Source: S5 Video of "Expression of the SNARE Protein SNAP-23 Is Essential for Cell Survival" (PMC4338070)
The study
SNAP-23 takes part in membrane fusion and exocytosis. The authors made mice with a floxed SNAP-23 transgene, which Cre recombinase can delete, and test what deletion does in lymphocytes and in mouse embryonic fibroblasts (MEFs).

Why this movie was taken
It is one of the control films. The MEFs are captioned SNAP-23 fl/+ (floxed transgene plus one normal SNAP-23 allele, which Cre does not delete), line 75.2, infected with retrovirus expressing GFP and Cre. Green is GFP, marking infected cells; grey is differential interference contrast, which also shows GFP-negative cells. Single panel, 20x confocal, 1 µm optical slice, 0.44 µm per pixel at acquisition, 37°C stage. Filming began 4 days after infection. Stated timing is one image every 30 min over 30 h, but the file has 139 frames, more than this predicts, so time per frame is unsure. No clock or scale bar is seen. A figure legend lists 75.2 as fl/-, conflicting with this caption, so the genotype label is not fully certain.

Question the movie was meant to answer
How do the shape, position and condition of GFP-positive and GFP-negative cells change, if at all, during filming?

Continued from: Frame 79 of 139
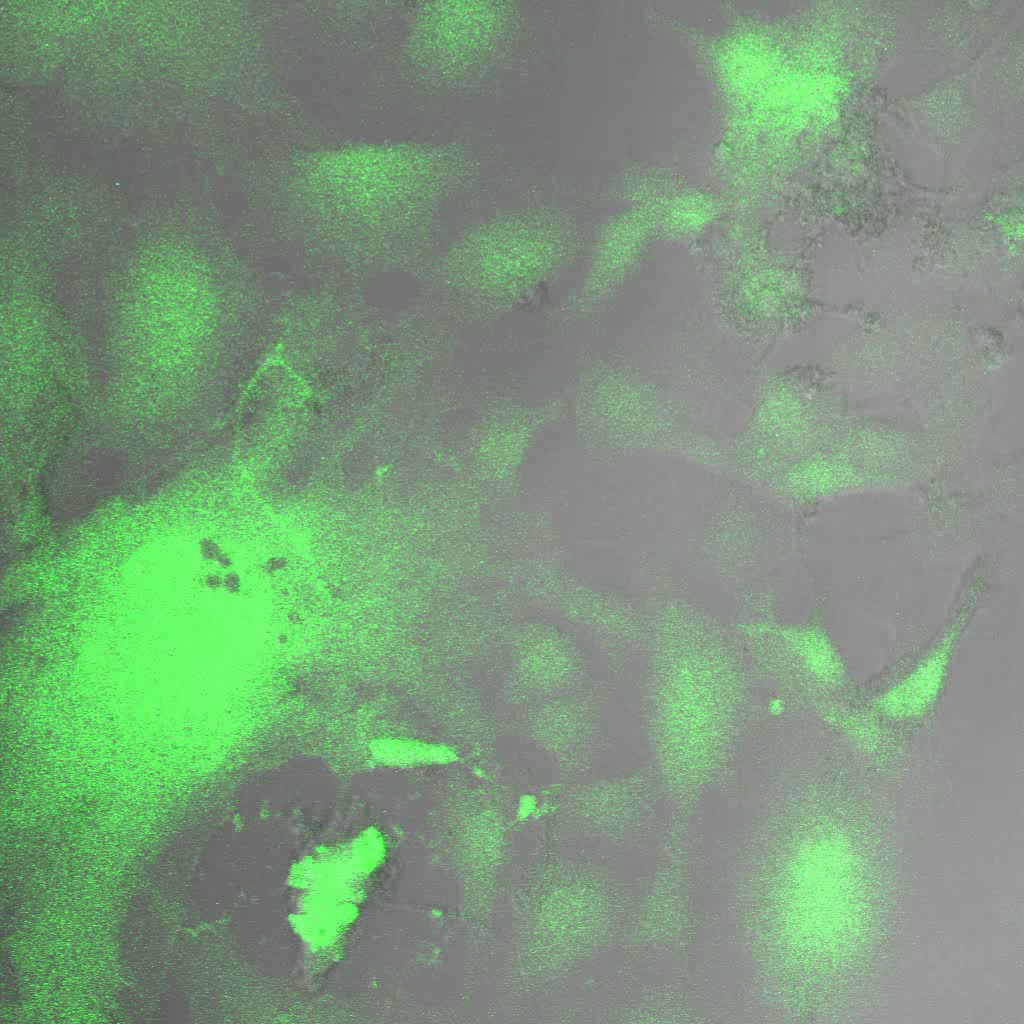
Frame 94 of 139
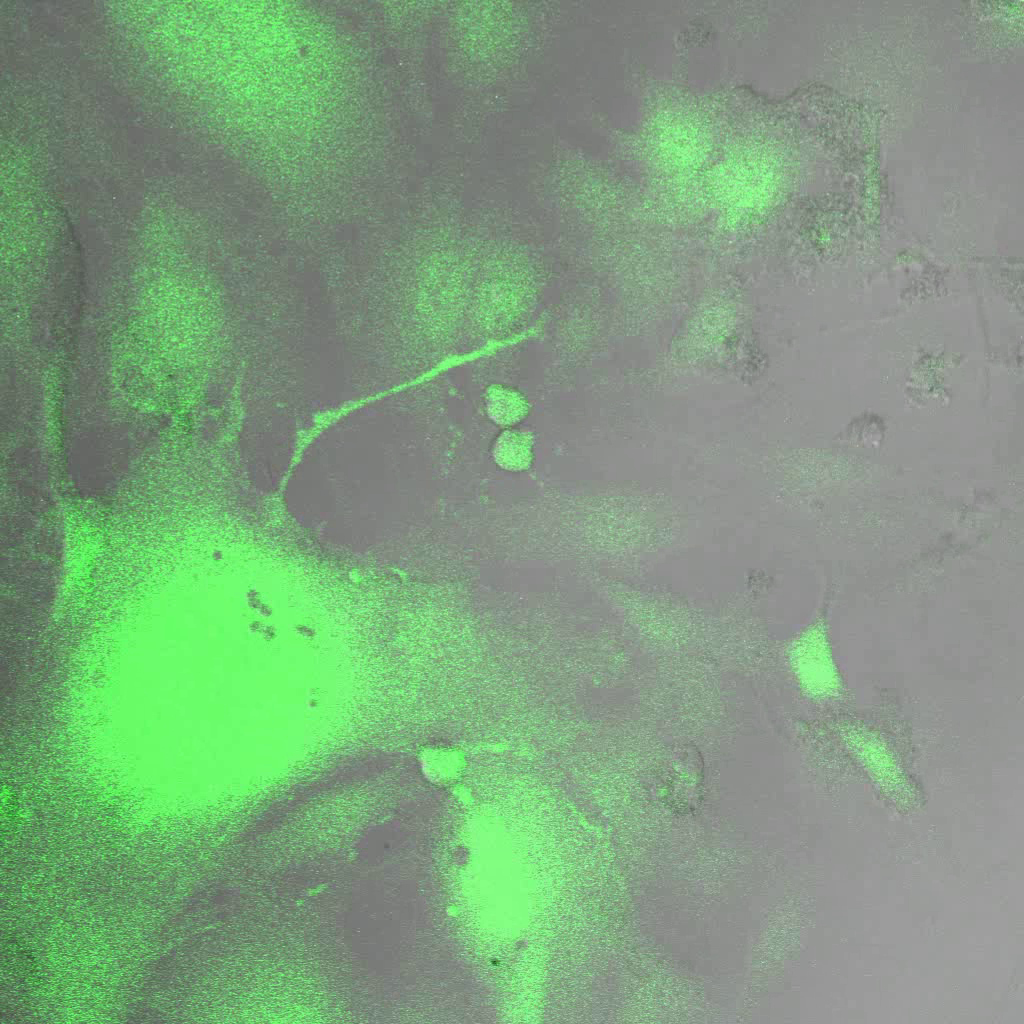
The bright lower fibroblast recovered: two frames after its jagged phase began it was a broad body again, and it has stayed one flat, oval cell with a GFP-excluding patch. No lasting pair emerged and its total GFP returned to about its earlier level, so failed cytokinesis or reversible detachment both fit.

At upper right, one of two neighbouring bright cells did much the same. It contracted into a compact body, erupted into ragged blebs in the next frame, and two frames later only flat, GFP-positive cells lay there, while the other kept its shape. Near them, two further cells rounded and became pairs that flattened. Two small, touching balls have just appeared at centre; a dim spread cell contracted there one frame earlier, so they are probably its daughters.

Death continued elsewhere. The spindle-shaped fibroblast to the right of the lower cell contracted, became a ball, then within three frames only a round, granular, GFP-poor body lay there, probably a ruptured cell. A large bright cell at lower right also rounded up and drifted out of view.

The brightest cell pulled back from a widening central gap, its edge narrowing to a long, taut strand, presumably tension against a persistent distal adhesion. The small GFP-positive strip keeps reshaping and is now rounded.

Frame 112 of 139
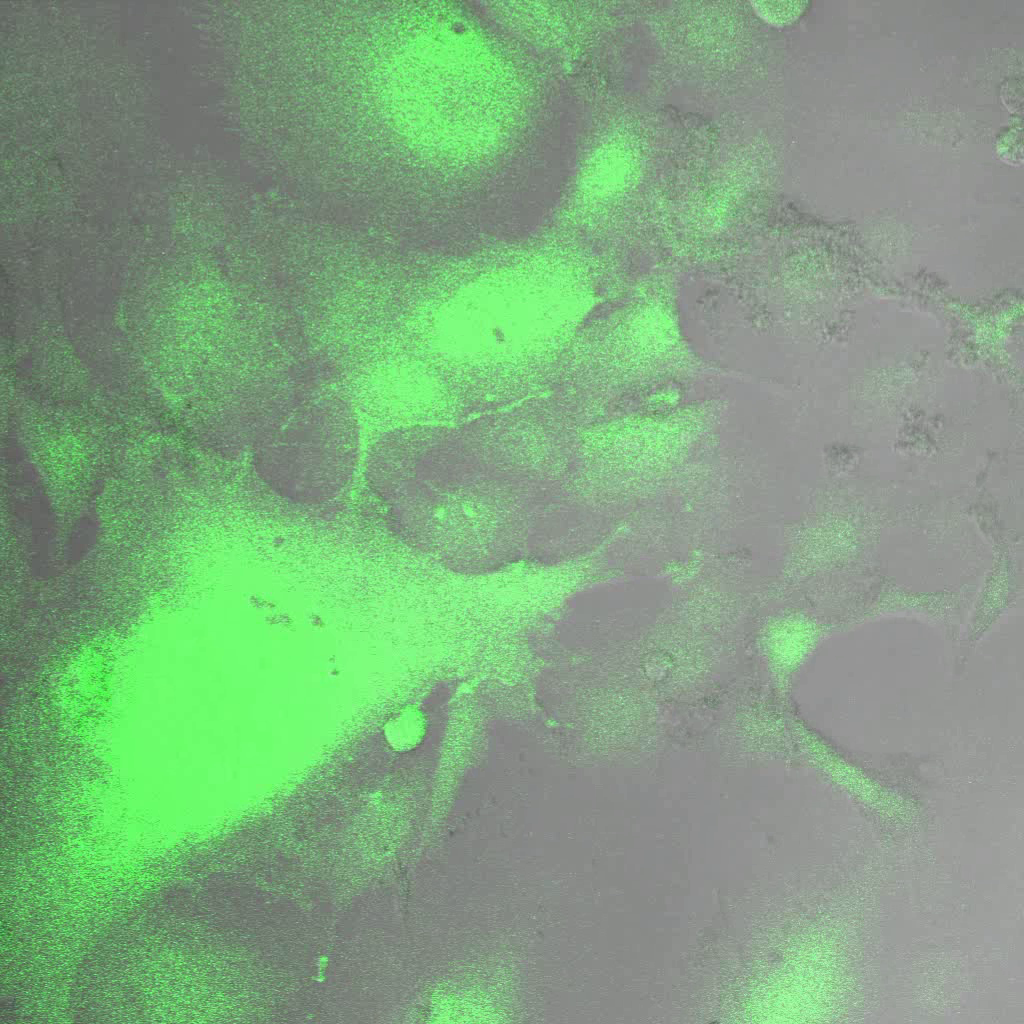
Migration now dominates, as fibroblasts crawl apart and pull on the attachments they share. The bright lower fibroblast travelled steadily away from the brightest cell, more than 100 µm toward the lower right edge of the field, exposing bare substrate behind it; this sustained directional movement confirms its recovery after rounding. The large upper-left fibroblast also moved rightward.

At upper right, the bright neighbours joined a tighter, multilobed cluster, which then dispersed into several flat, GFP-positive cells. One bright cell from it crawled into the central gap, so the lobes were mostly living, crowded cells. The brightest cell's taut strand became a branched tether linking it to these neighbours, its junction shifting as tension changed. That cell's right flank narrowed into a scalloped arm, as expected when contraction pulls the edge between persistent adhesions.

The two small central balls separated and flattened, confirming living daughters. Near the top edge, another cell contracted, became two bodies and flattened, a clear division. By contrast, a small cell beside the brightest cell's arm rounded, then broke into fragments that soon disappeared, so probable death continued. The small GFP-positive cell changed between rounded and angular, while a body beside it contracted and probably re-spread.

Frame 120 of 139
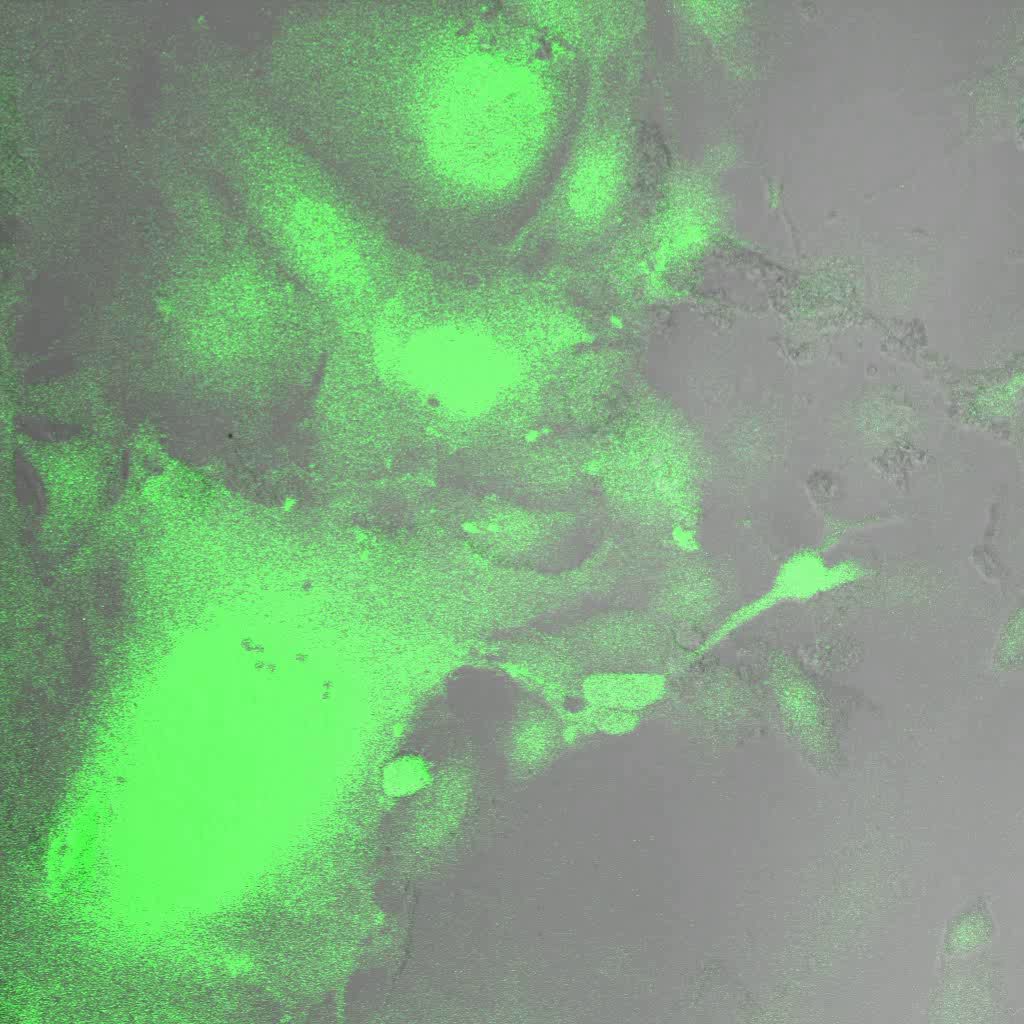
The control fibroblasts remain active, releasing old attachments while nearby cells contract, divide or die. The brightest cell's tether thinned, then broke into GFP-positive beads as spread cells closed much of the central gap. Its scalloped arm broadened into a diffuse sheet, so contraction there was not a prelude to collapse. The bright lower fibroblast and its neighbour left the field, enlarging the bare lower area.

At right, the arched cell contracted from two connected swellings into one drop-shaped body, then a dimmer ball, and in the next frame only a granular, GFP-poor patch lay there. That stepwise GFP loss favours death with membrane rupture. A separate flat cell above it has contracted into a long-tailed spindle. By the debris strip, a triangular cell drew itself out along its tail and rounded abruptly, leaving a tether to its old site; one frame later it was a smaller ball with a ragged strip, then only dim, spread cytoplasm. Division, death or re-spreading all fit.

Beside the brightest cell's arm, flat cells have just been replaced by compact, GFP-retaining lobes, too recent to tell division from death. The small GFP-positive cell persists, and so do the brightest cell's GFP-excluding patches.

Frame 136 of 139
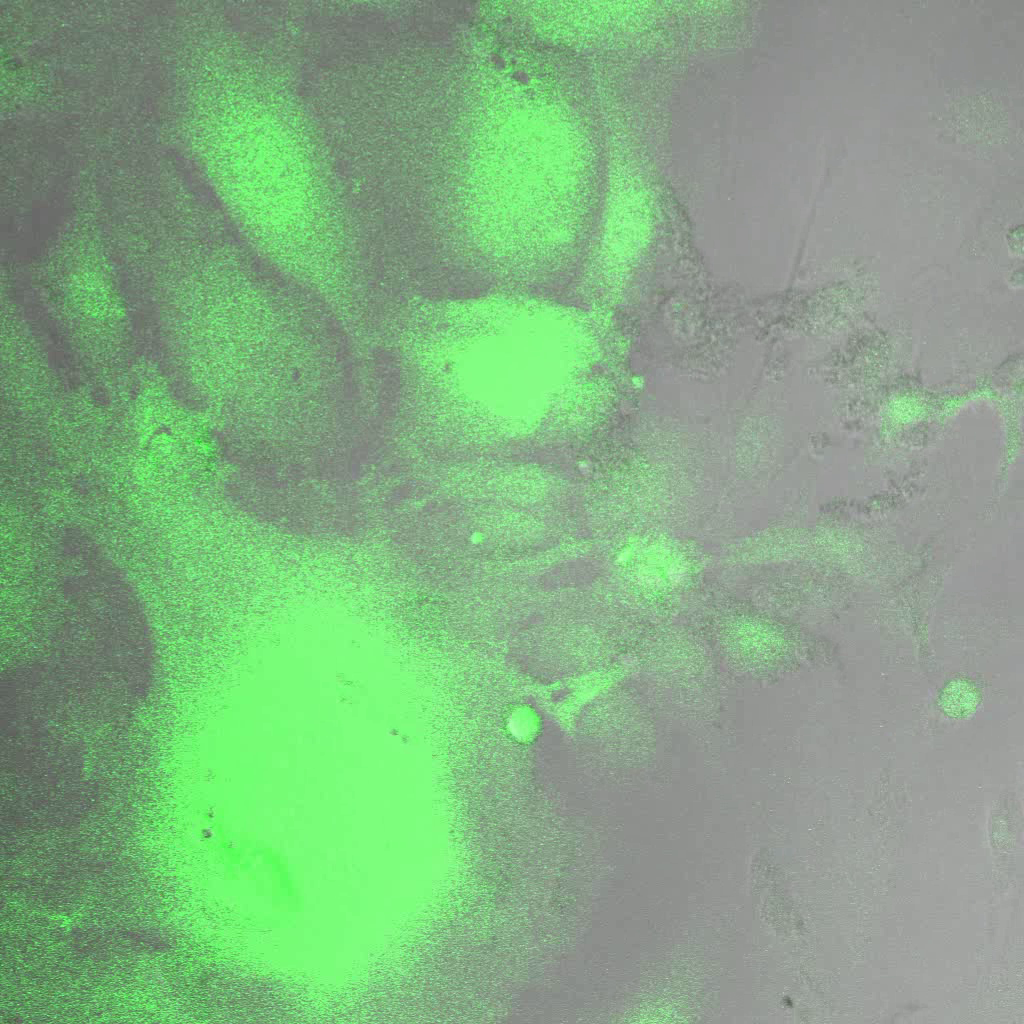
Probable divisions, death and directed spreading all continue close to the end of filming. The long-tailed cell at right rounded, stayed a smooth ball for three frames, became two adjacent bodies, then flat cells, consistent with mitosis and re-adhesion. In the centre, a contracted cell passed through a ragged, jagged phase and then gave way to two stacked flat ovals, and the compact lobes beside the brightest cell's arm gave way to spread cells, favouring division or recoil over death. Farther right, another ball became multilobed and then flattened along an arched tether.

By contrast, the fibroblast beside the debris strip broke into ragged blebs and compacted into a ball that shrank over several frames, then lost its GFP within one frame, leaving a faint granular patch. This is probably apoptosis ending in membrane rupture. A dim ball at right stayed round far longer than the dividing cells, suggesting failed adhesion, mitotic arrest or death.

The brightest cell pulled away on its left and spread rightward over bare substrate, as the small GFP-positive cell beside it shifted and rounded. Fewer GFP-excluding patches are visible, perhaps because some left the optical slice or are masked by saturating GFP.

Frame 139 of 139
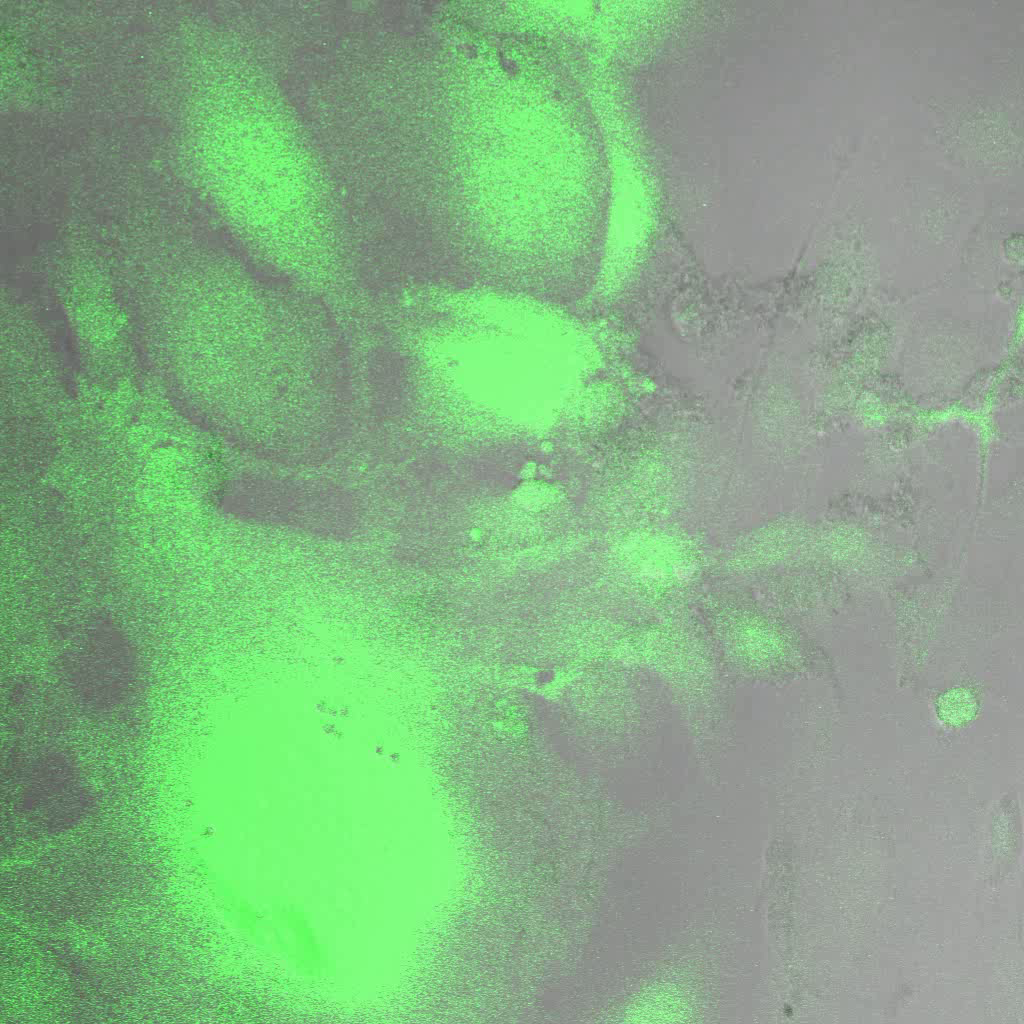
Another fibroblast is rounding and blebbing as filming stops, while survivors keep spreading. In the centre, the upper of the two stacked ovals was replaced within one frame by a GFP-bright ball, which became jagged in the next and ended as unequal, GFP-retaining blebs. Apoptosis is possible, but other cells in this culture passed through a similar jagged phase and re-spread, so its fate is open. The rounded GFP-positive cell beside the brightest cell gave way within one frame to a dim granular patch that did not re-form, favouring rupture or fragmentation.

Meanwhile, GFP-positive cytoplasm spread into the gap left of the brightest cell, dividing it into smaller patches. That cell's GFP-excluding patches became clearer again, supporting movement through the optical slice rather than loss. At right, the arched cell thinned into a taut branch, while the dim ball stayed round.

Overall, infected fibroblasts can move, re-spread and divide despite frequent death. If the genotype is right, death alone cannot be attributed to SNAP-23 loss; GFP-negative cells remain poorly resolved.

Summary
These fibroblasts live by balancing adhesion, actin-driven spreading and actomyosin contraction, while membrane fusion should supply new surface and adhesion receptors. If filming lasted 30 h, frames are about 13 min apart; at 30 min each, the film covers about 69 h. Daughters here flatten in one or two frames, whereas one pair in the mock-infected companion film took about three 20-min frames; this weakly favours the longer interval.

At frame 1 many GFP-positive cells were flat and attached. By frame 19 one bright cell had blebbed, compacted and lost its GFP, and by frame 26 other rounded cells had abruptly lost theirs, probably through membrane rupture. Many others rounded, became paired bodies and re-spread, most strikingly between frames 65 and 79, when about seven did so.

Between frames 57 and 65 a thin neck stretched and snapped. The bright lower fibroblast rounded just before frame 79, recovered within a few frames, then crawled out of view by frame 120. The brightest cell stayed spread from frame 34 onward, pulling tethers until they broke near frame 120, then shifted toward bare substrate. At frame 139 a freshly blebbed cell of unknown fate lay beside well-spread cells.

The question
The movie answers this partly. GFP-positive cells changed continually: they crawled, retracted, re-spread and probably divided (frames 34, 47, 57, 79, 136), while others fragmented or lost GFP and left granular remnants (frames 19, 26, 65, 94, 120, 136). Many remained spread at the end, so infection and imaging did not cause uniform rounding or loss. Blebbing alone was a poor sign of death, because several blebbed cells were followed by spread ones. Death was nonetheless frequent, and without a death marker or complete tracking its rate cannot be given.

GFP-negative cells are not answered: weak DIC contrast rarely separates them from bare substrate, and GFP-poor debris may come from infected cells. In the companion film of floxed/null line 75.1 given the same virus, by contrast, many GFP-positive cells are already round and clustered at the start. That difference fits a need for SNAP-23, but lines and cultures also differ, and the uncertain genotype weakens this film as a control.

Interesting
1. The bright lower fibroblast rounded, became jagged and returned as one flat cell (frames 65–94), keeping about its earlier GFP. Failed cytokinesis, giving a binucleate cell, or reversible detachment could explain this. Other cells also passed from jagged blebs to spread cells (frames 13–15, 41–43, 86–88, 128–130); blebs are known in cytokinesis and spreading as well as apoptosis [PMC6391022]. Recovery of the lower cell is fairly certain, the cause is not. A histone reporter and membrane label would distinguish them.

2. The brightest cell carried GFP-excluding patches that split, regrouped and persisted (frames 34–139). Vacuoles, or debris engulfed from dying neighbours, are plausible; adherent debris remains possible. Confidence is moderate that they travel with the cell, low on identity. Z-stacks with LAMP1, dextran and pre-labelled apoptotic cells would test this.

3. The same cell became very large and its GFP saturated (frames 65–139), with no division seen. This could mean senescence or polyploidy, with GFP accumulating; focus and cell thickness also alter the signal. The large spread area is clear, the cause is a guess. DNA content, EdU and senescence-associated β-galactosidase, with volumetric GFP measurement, would help.

